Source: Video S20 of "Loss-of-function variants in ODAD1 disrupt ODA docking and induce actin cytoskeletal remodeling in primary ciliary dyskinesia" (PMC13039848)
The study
The authors examine airway cells from patients with primary ciliary dyskinesia, an inherited disorder of motile cilia, who carry variants in ODAD1, a gene for a component of the complex that docks outer dynein arms (the motors that drive ciliary beating). They study nasal cells, air-liquid interface cultures and organoids.

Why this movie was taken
It belongs to a gene-delivery test. Human nasal basal cells from a patient with the c.705_706insGCAG variant were transduced with a lentivirus carrying wild-type ODAD1 (V5-tagged), then grown into apical-out airway organoids, in which the ciliated surface faces outward; organoids were analysed on day 14 of differentiation. Video S19 is the companion without lentivirus. Single panel, transmitted light (methods state high-speed DIC video microscopy), no fluorescent marker. The methods give 255 frames per second for recordings; the playback rate and whether every frame was kept are not stated, and no clock is printed. Scale bar 20 µm.

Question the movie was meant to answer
Do the cilia on the surface of this organoid move, and if so, how fast and in what pattern?

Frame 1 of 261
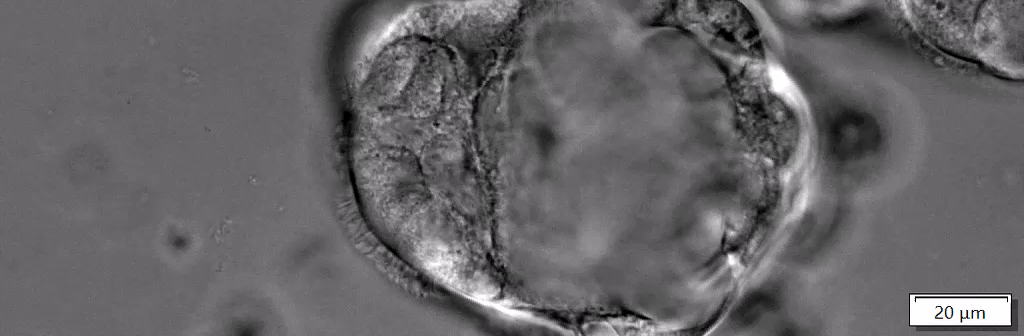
The system is an airway epithelium grown inside out: columnar cells wall a rounded organoid, their basal sides facing the blurred core and their apical membranes facing the medium. Along the lower flank, on the side with the thickest wall, the apical border carries a fringe of motile cilia, roughly 5–6 µm long by the scale bar and spread over about 30 µm, probably more than one multiciliated cell. A shorter, blurrier fringe is just visible farther up the same flank, while the thin opposite wall shows no clear cilia, so ciliation looks patchy in this plane.

In a healthy cilium, outer dynein arms slide neighbouring doublet microtubules and supply much of the power that sets beat frequency. ODAD1 helps anchor those arms; without it cilia still assemble, but in earlier patients most were immotile and only a few beat stiffly (PMC8835943). These patient cells received wild-type ODAD1, so the movie asks whether restored docking yields a beat. Nothing here shows which cells were transduced.

At this instant the cilia stand out from the membrane, fairly upright and separate along the upper part of the patch and more tangled below. Ciliogenesis has therefore succeeded, but one frame cannot tell beating from stillness. Small particles in the nearby medium may later report flow, though they could also simply drift.

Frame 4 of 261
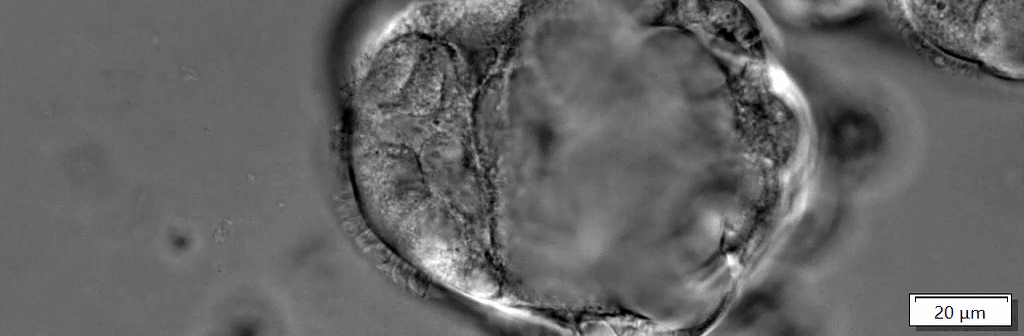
The cilia are moving under their own power: over three frame steps the fringe on the lower flank changes posture at each step while the apical membrane and cell bodies beneath stay put. At the lower end of the patch, cilia that were tangled and lying partly along the surface now stand out as separate, curved shafts. Such bending over a still membrane fits dynein-driven sliding of the doublets better than thermal jitter or organoid drift, although flow from neighbouring cilia could add to it.

No cilium has clearly returned to its starting posture, so beat frequency and stroke pattern cannot be read yet. Movement alone also does not prove that outer arms are restored, since inner arms can drive residual motion. Nearby particles have barely shifted, so there is no sign of flow so far.

Farther up the same flank, the second, blurrier fringe also changes outline, so it too probably consists of moving cilia.

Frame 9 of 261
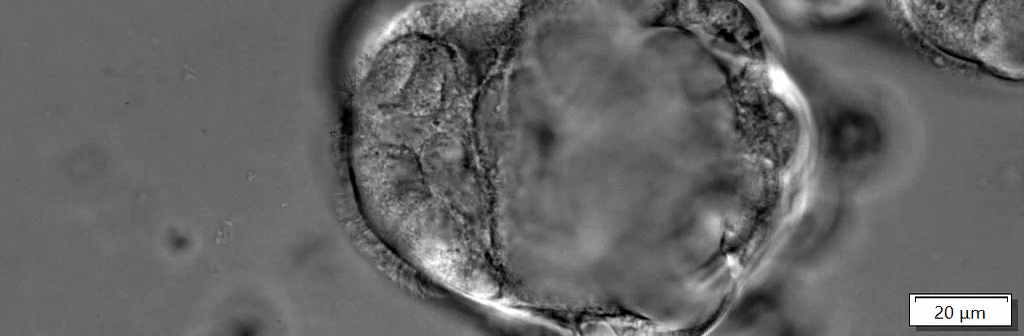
The cilia keep bending actively, and the lower tuft now goes from standing out to lying over. Its separate, curved shafts draw together over the first few steps, and by the end they lean closer to the still apical membrane. Farther up the patch, cilia swing through different angles and still stand out individually, so neighbouring groups do not share one posture. Beating in waves, with each group slightly out of phase with the next, would look like this, but so would poor coordination.

The lower tuft's lean recalls its posture at the start, but single shafts cannot be followed through the crowd, so this is not yet a beat period. If every frame were kept at 255 per second, a cycle this short would exceed 30 Hz, implausibly fast for human airway cilia. Either the resemblance is not a full cycle or frames were dropped.

Nearby particles only jiggle or turn in place, which suggests little net flow where they lie, well away from the cilia.

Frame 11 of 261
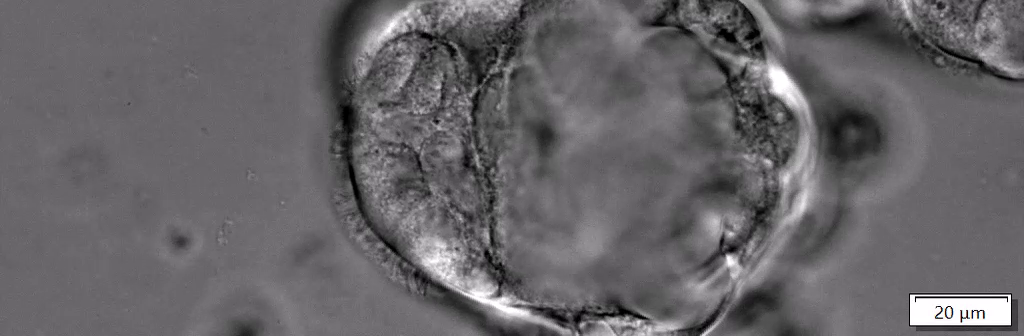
The cilia of the lower tuft reverse and stand up again, which makes a repeated, driven beat more convincing than a single displacement. They begin leaning along the apical membrane; one frame later they project outward as separate, dark shafts, then hold nearly that posture with only a small further shift. The membrane at their base stays still, so the axonemes are probably bending through switching dynein activity on opposite sides, although flow from neighbours could still contribute.

The tuft has now gone from lying to standing to lying to standing. Standing postures recur about six or seven frames apart, a tentative beat period since no single shaft can be followed. At 255 frames per second that would be near 40 Hz, so dropped frames look more likely than such a fast beat. The quick rise and the pause may hint at unequal stroke phases, but the sampling is too coarse to assign power and recovery strokes.

Suspended particles move only a fraction of a micrometre, so directed flow is still unproven.

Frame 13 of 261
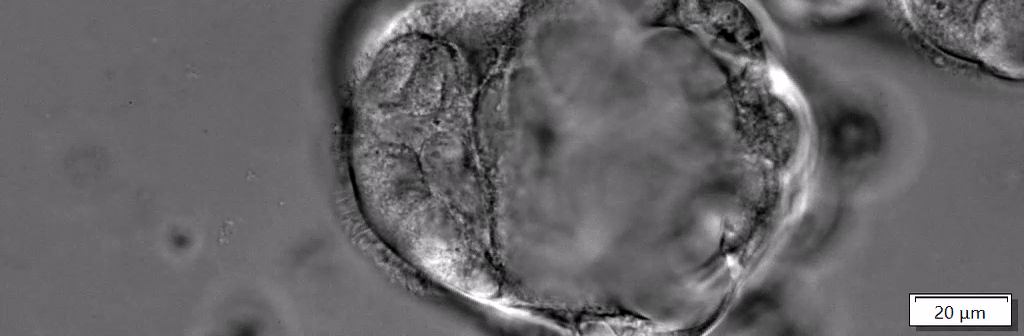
The cilia at the two ends of the patch now take opposite postures, which shows a phase difference along the epithelium at this moment. The lower tuft starts with dark, separate shafts standing out, draws together, and by the end leans along the still apical membrane. Roughly 20 µm up the flank, cilia that were a blurred tangle come up as parallel, well-separated shafts. A metachronal wave, in which each cilium's flow helps time its neighbour's, could produce this lag, but so could two cells beating independently, even at different rates; no wavefront can be followed travelling between them.

The upright-above, tangled-below arrangement recalls the first frame only loosely, because the shafts do not return to the same places at either end. It therefore gives no cycle length for the patch as a whole. The fold-down takes one to two frames, about as quick as the rise, so stroke asymmetry remains unproven.

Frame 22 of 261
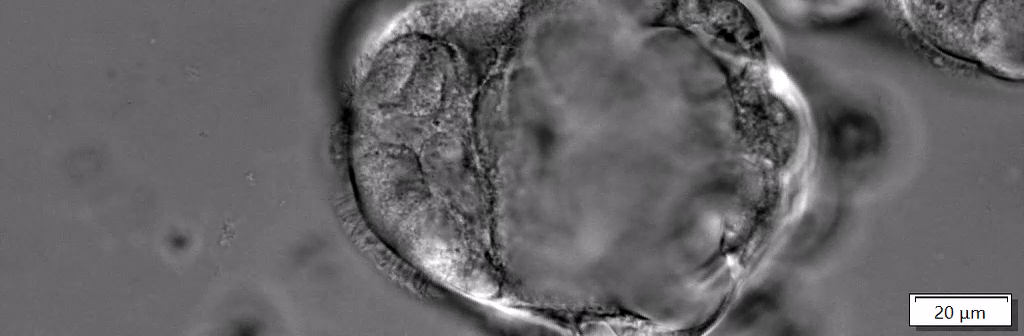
The cilia sustain a repeating beat, and the two ends of the patch run at different rates. At the upper end, parallel shafts stand out from the apical membrane, lose their separation, and return to a similar posture about every four frames. The lower tuft resembles itself best about six frames apart, as before. Neighbouring stretches of one ciliated border are therefore not sharing a single rhythm, probably because separate multiciliated cells set their own pace. These remain group rhythms rather than tracked single cilia, and their values in hertz depend on whether frames were dropped.

Separate, upright shafts also appear mid-patch and low down just after the upper cilia blur. With unequal rates such a succession arises by chance, so it is no evidence for a wave moving down the flank.

The second ciliated group farther up the flank swells outward and flattens roughly every four frames, so motility is not confined to one patch. The distant particles still shift little, giving no evidence of directed transport there.

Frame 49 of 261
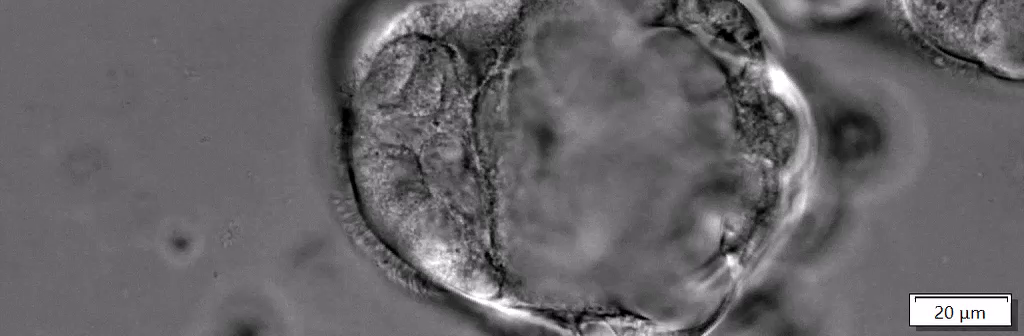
The cilia keep beating through this longer stretch, with no sign of stalling or fading. The whole patch is still changing posture while the apical membrane beneath stays put. At this scale viscosity stops a cilium almost as soon as its motors stop, so sustained bending means dyneins are continuously spending ATP. That argues against a brief twitch, but does not show that outer arms are doing the work.

The second group farther up the flank gives the cleanest rhythm: its cilia push out a curved outline and then draw back or lie over, two frames apart, and regain the same outline every four frames through most of the stretch. The upper end of the main patch also repeats about every four frames, though less cleanly, while the lower tuft takes six to seven. So the border contains at least two beat rates, and ends that start in step must drift apart.

The distant clump shifts by less than a micrometre and a speck comes into focus beside it, which looks more like diffusion than ciliary transport.

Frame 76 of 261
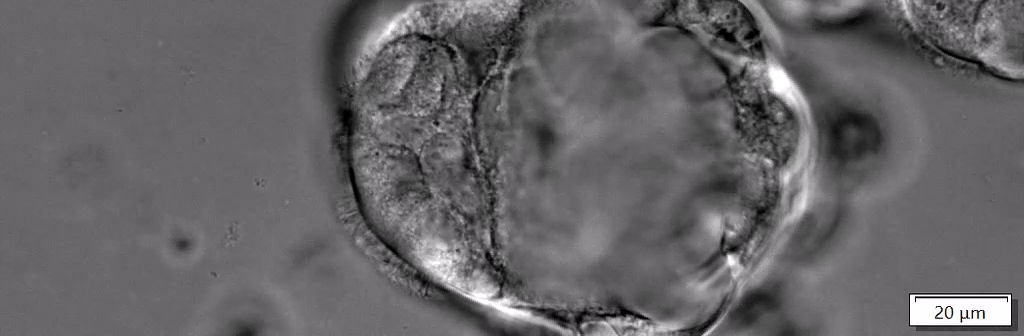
The cilia are still beating along the flank, with no sign that the motors are running down. The upper shafts blur, regroup and stand out parallel by the end, while the lower tuft passes between separate, curved shafts and a tangle. Farther up, the second group gathers into a dark, projecting tuft and thins again, so its cilia are still moving too.

The difference in rate along the border persists. The upper shafts and the second group each return to a similar posture about every four frames, and the lower tuft every six to seven. A cell's beat rate depends on its dynein activity, ATP supply, calcium and load, so neighbouring cells can differ; which of these differs here cannot be told. Cilia also line up at more than one point in a stroke, so the mere sight of separate shafts is a poor marker of phase.

The small cluster of specks nearest this flank moves about 2 µm, partly toward the organoid and partly along it, while the clump and its dark neighbour shift by roughly half a micrometre or less. One body moving alone gives little support for a shared, cilia-driven current.

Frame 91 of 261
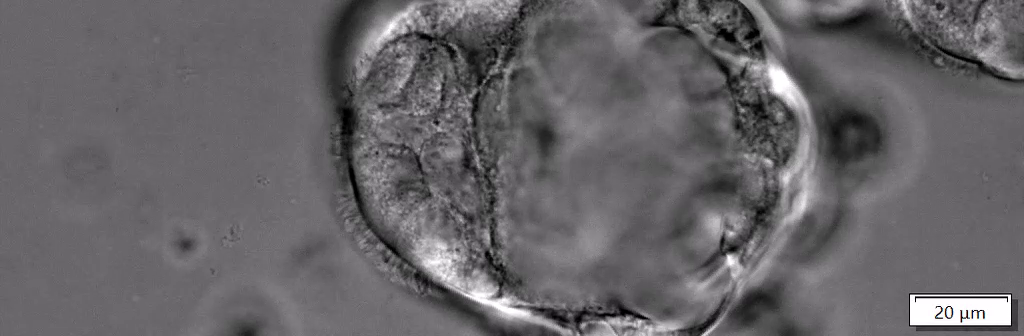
The cilia keep beating, but the timing between the two ends of the patch does not stay fixed. Partway through, parallel shafts stand out from the apical membrane at the upper end while the lower tuft also separates into distinct shafts. A few frames later the upper shafts are still distinct, but the lower tuft has blurred into a tangle. A steady opposite-phase lag is therefore excluded for these two groups. The upper cilia repeat about every four frames and the lower tuft every six to seven, and groups beating at different rates cannot hold one phase relation. Coupling through the fluid is evidently too weak to pull them into step. A wave within each group is still possible, because shaft separation marks phase poorly and the sampling is coarse.

In the medium, the dark out-of-focus particle moves about 0.6 µm toward the organoid, more than before. The clump beside it mainly changes shape or turns, and a nearby speck shifts in another direction. Diffusion explains such unshared movement better than a common current, although weak flow at the particle's own depth remains possible.

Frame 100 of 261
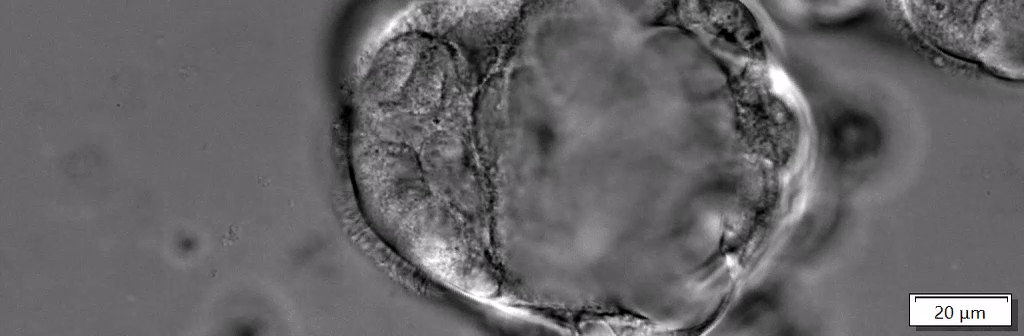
The lower tuft's cilia complete what looks like another driven cycle. They stand out early as dark, separate shafts, draw into a low tangle over the next few frames, and resemble their starting posture again about five to six frames later, while the apical membrane stays put. That fits this tuft's usual six-to-seven-frame recurrence, though it is still a group rhythm and cannot be converted to hertz.

Midway through that cycle, while the lower tuft is tangled, cilia higher in the patch show their clearest parallel shafts; these then blur before the lower tuft re-emerges. The upper cilia fit more than one swing into the lower tuft's single cycle, so the two ends lag each other now after sharing a posture in the previous stretch. Cells beating at different rates behave this way without any wave passing between them.

The clump and dark particle shift by less than about half a micrometre, and the small cluster near the flank by about 0.8 µm toward the organoid, so there is only weak evidence of directed flow.

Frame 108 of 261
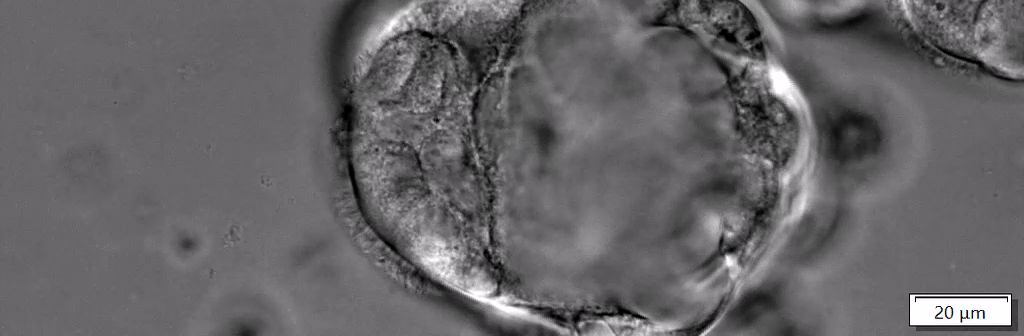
The cilia at the upper end of the patch run through about two swings here. Their shafts stand out long and parallel from the apical membrane, soften, stand out parallel again about three to four frames later, then lean and lose definition before starting to separate at the end. Similar postures return about four frames apart, in step with the earlier rhythm of this end. It is still not a single-cilium beat frequency.

The lower tuft moves more slowly, holding distinct shafts while the upper cilia rise, tangling while they pass through the next posture, and regaining its early posture after about seven frames. The two ends therefore differ in rate and not only in phase; whether flow between them alters either rate cannot be told.

Farther up the flank, the second group also swells and flattens about every four frames, so it still moves. The clump and a nearby speck shift by under half a micrometre in different directions, again without evidence of a shared current.

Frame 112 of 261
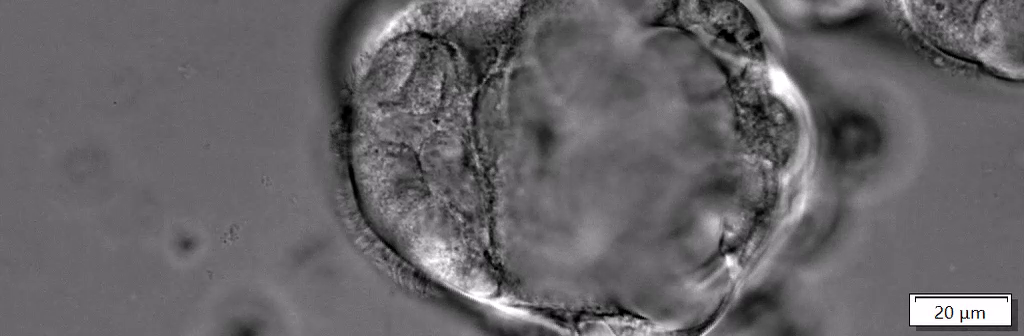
The cilia move through part of another cycle, with the two ends of the patch again out of step. At the upper end, shafts that were just separating stand out parallel from the still apical membrane for about two to three frames, then lean over at the end while remaining distinct. The lower tuft shows separate, curved shafts early, draws into a low tangle, then stands out again within the final frame.

The lower tuft's two clear views are only about three frames apart, half the tentative six-frame cycle. Cilia probably line up on both the outward and return swings, although irregular beating would also fit. This supports the earlier caution that shaft separation alone cannot mark phase or beat frequency.

The second group farther up the flank flattens from a dark, projecting fringe and partly re-emerges, so it is still motile too. The suspended clump and its neighbouring speck shift roughly half a micrometre and diverge slightly, which still gives no clear sign of a shared current.

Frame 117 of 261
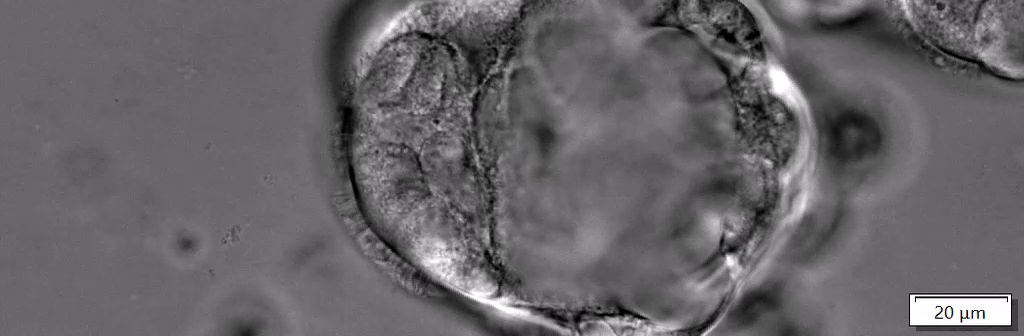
The cilia keep beating, and neighbouring stretches of the patch still take different postures at the same moment. At the upper end, blurred, leaning shafts become parallel and stand out from the apical membrane within about two frames. They lose that alignment one frame later, while cilia just below them show distinct slanted shafts, and then line up again over the last two frames. The changing posture across such a short distance could be part of a metachronal wave, but it does not progress steadily enough to give a direction.

The lower tuft goes from separate, curved shafts to a tangle and back in about four frames, shorter than the tentative six-frame cycle. As in the last stretch, the cilia probably line up more than once per stroke, so this does not mean they have sped up.

Farther up the flank, the second group's dark fringe thins and partly changes outline, consistent with continued motility. The suspended clump mainly turns or shifts focus and its neighbours barely move, so directed flow remains undetected there.

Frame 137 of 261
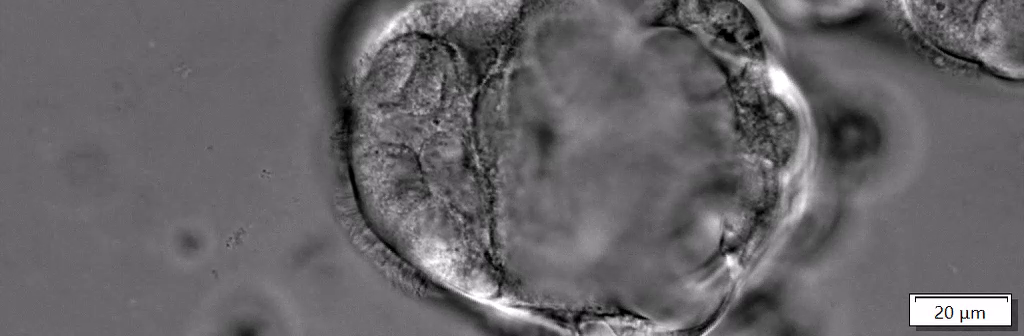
The cilia keep beating, and the upper end of the patch again alternates faster than the lower. Its shafts stand out from the still apical membrane, lean, and stand out again, with similar postures about four frames apart and again at eight and eleven. Upright views seven frames apart are therefore roughly two swings rather than one. The lower tuft shows distinct, curved shafts early, tangles while the upper cilia pass through both upright and leaning postures, then separates again, repeating about every six frames. With unequal rates the two ends hold no fixed posture relation.

The medium now gives a first hint of shared transport. The dark particle, the clump and the speck below it all shift roughly 0.6–1.2 µm toward the organoid, while the small cluster nearest the organoid slides about 1.5 µm along its flank. The organoid stays put, so stage drift is unlikely. Slow recirculation driven by the cilia could do this, but with so few particles, diffusion or background convection remains possible.

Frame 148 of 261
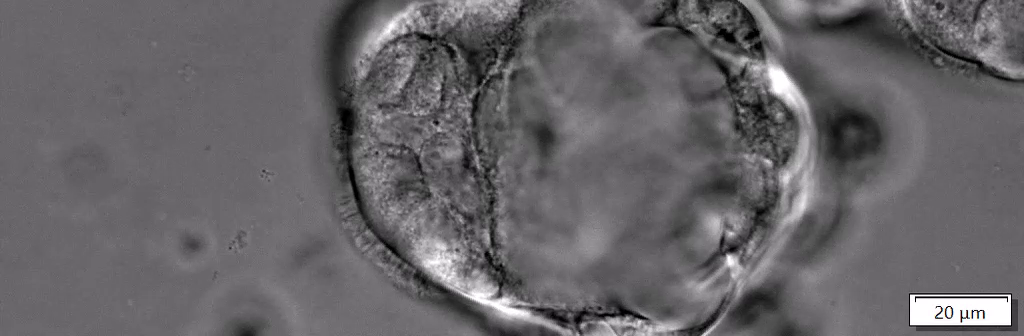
The cilia at the upper end of the patch repeat their swing at a fairly steady pace, with level and slanted shafts alternating. A level or slanted posture returns about four frames later, so views seven frames apart hold nearly two swings. A faster beat sampled this coarsely could still look the same, and hertz remains out of reach.

The lower tuft shows separate, dark shafts early, then blurs, repeating about every six frames. By the end the clearest shafts run from the upper end into mid-patch while the low tuft stays tangled. Neighbouring groups still beat out of step because their rates differ, and I cannot follow a wavefront.

In the medium, the clump and dark particle move another 0.4–0.8 µm, mainly toward the organoid, and the small speck closest to the main patch moves about 1 µm the same way. The small cluster nearer the upper flank barely moves. This modestly favours weak inward flow near the cilia, though diffusion or background convection could still account for it.

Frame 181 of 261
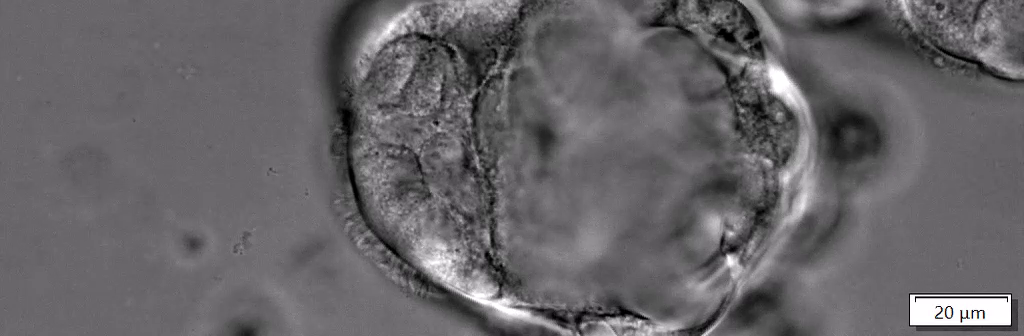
The cilia are still beating across the main patch, with no sign of exhaustion. At about four frames per swing the upper shafts have gone through roughly eight swings since the last view, and the slower lower tuft through about five. The upper shafts lose their alignment, stand out parallel again and stay distinct through the last views, while the lower tuft moves from a tangle to clearer shafts. The upper shafts have not paused upright: when views fall five to eight frames apart they sample a quick beat stroboscopically, so successive postures can look deceptively alike. For the same reason, they cannot show which way a wave travels.

The second group farther up the flank swells into a rounded, projecting outline and flattens about every four frames, reversing its posture two frames later. Its brisk, regular beat is the easiest to read on this border.

In the medium, the clump moves about 0.8 µm toward the organoid and the dark particle less than half that. The cluster and the small speck nearer the flank move about 1.3–1.8 µm, inward and along it. Weak inward flow near the ciliated flank is possible, but convection or diffusion could also do this.

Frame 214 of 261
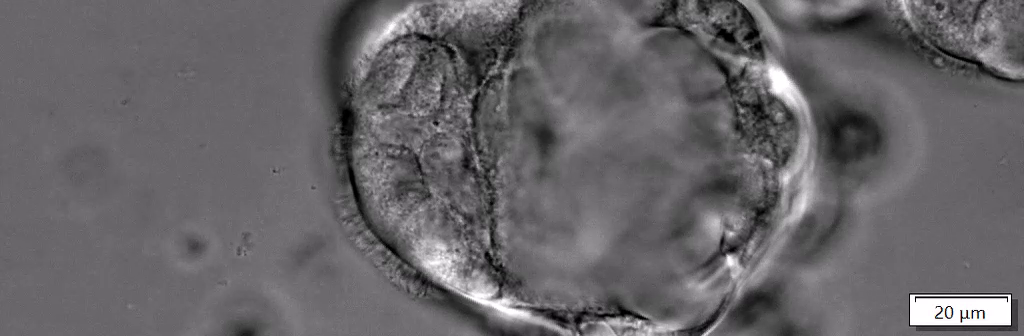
The cilia repeat their swing with some regularity, but not on one shared clock. At the upper end of the main patch, shafts blur, stand out parallel from the still apical membrane, slant, and blur again, returning to a similar posture about every four frames. The second group farther up the flank regains a rounded outline slightly faster, nearer 3.7 frames, so its outlines 22 frames apart span about six beats. The lower tuft and the middle of the patch take six frames or more. The slow succession between widely spaced views is stroboscopic, so it reveals neither stroke direction nor wave direction. The lower tuft changes between clearer shafts and a tangle without matching the upper end, as unequal rates predict.

In the medium, the clump and dark particle shift only about half a micrometre, while smaller specks move a micrometre or more but diverge, some inward and one away from the organoid. The smallest bodies wandering farthest suggests diffusion, perhaps over a weak inward drift; cilia-driven transport remains unproven.

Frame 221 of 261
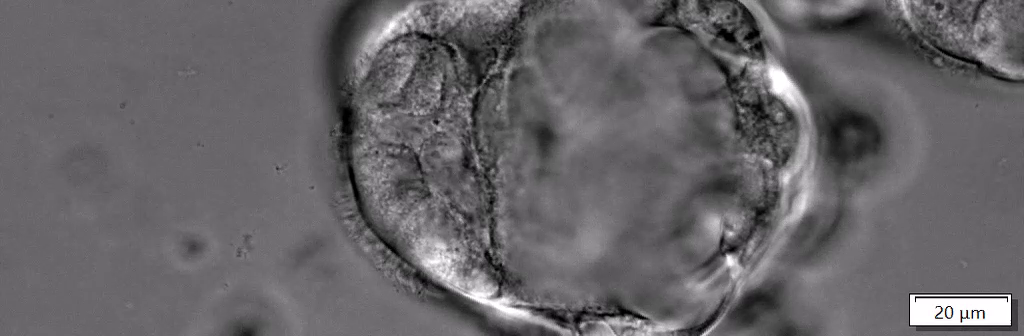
The cilia at the upper end swing through level, slanted and level postures again in about four frames. Long parallel shafts stand out from the still apical membrane, slant within one frame, lose definition, and are level again four to five frames after they first were. The second group beside them runs at nearly the same pace: its outline reverses two frames later and returns after four. If every frame were kept at 255 per second, this would be near 64 Hz, far above any human airway cilium, so dropped frames look very likely.

The lower tuft and mid-patch repeat only after about six frames, and the lower tuft keeps fairly distinct shafts for most of this time, so the ends again lack a steady phase relation. Suspended specks move up to about 0.8 µm in different directions, while the clump and dark particle barely shift, which fits diffusion better than a shared cilia-driven current.

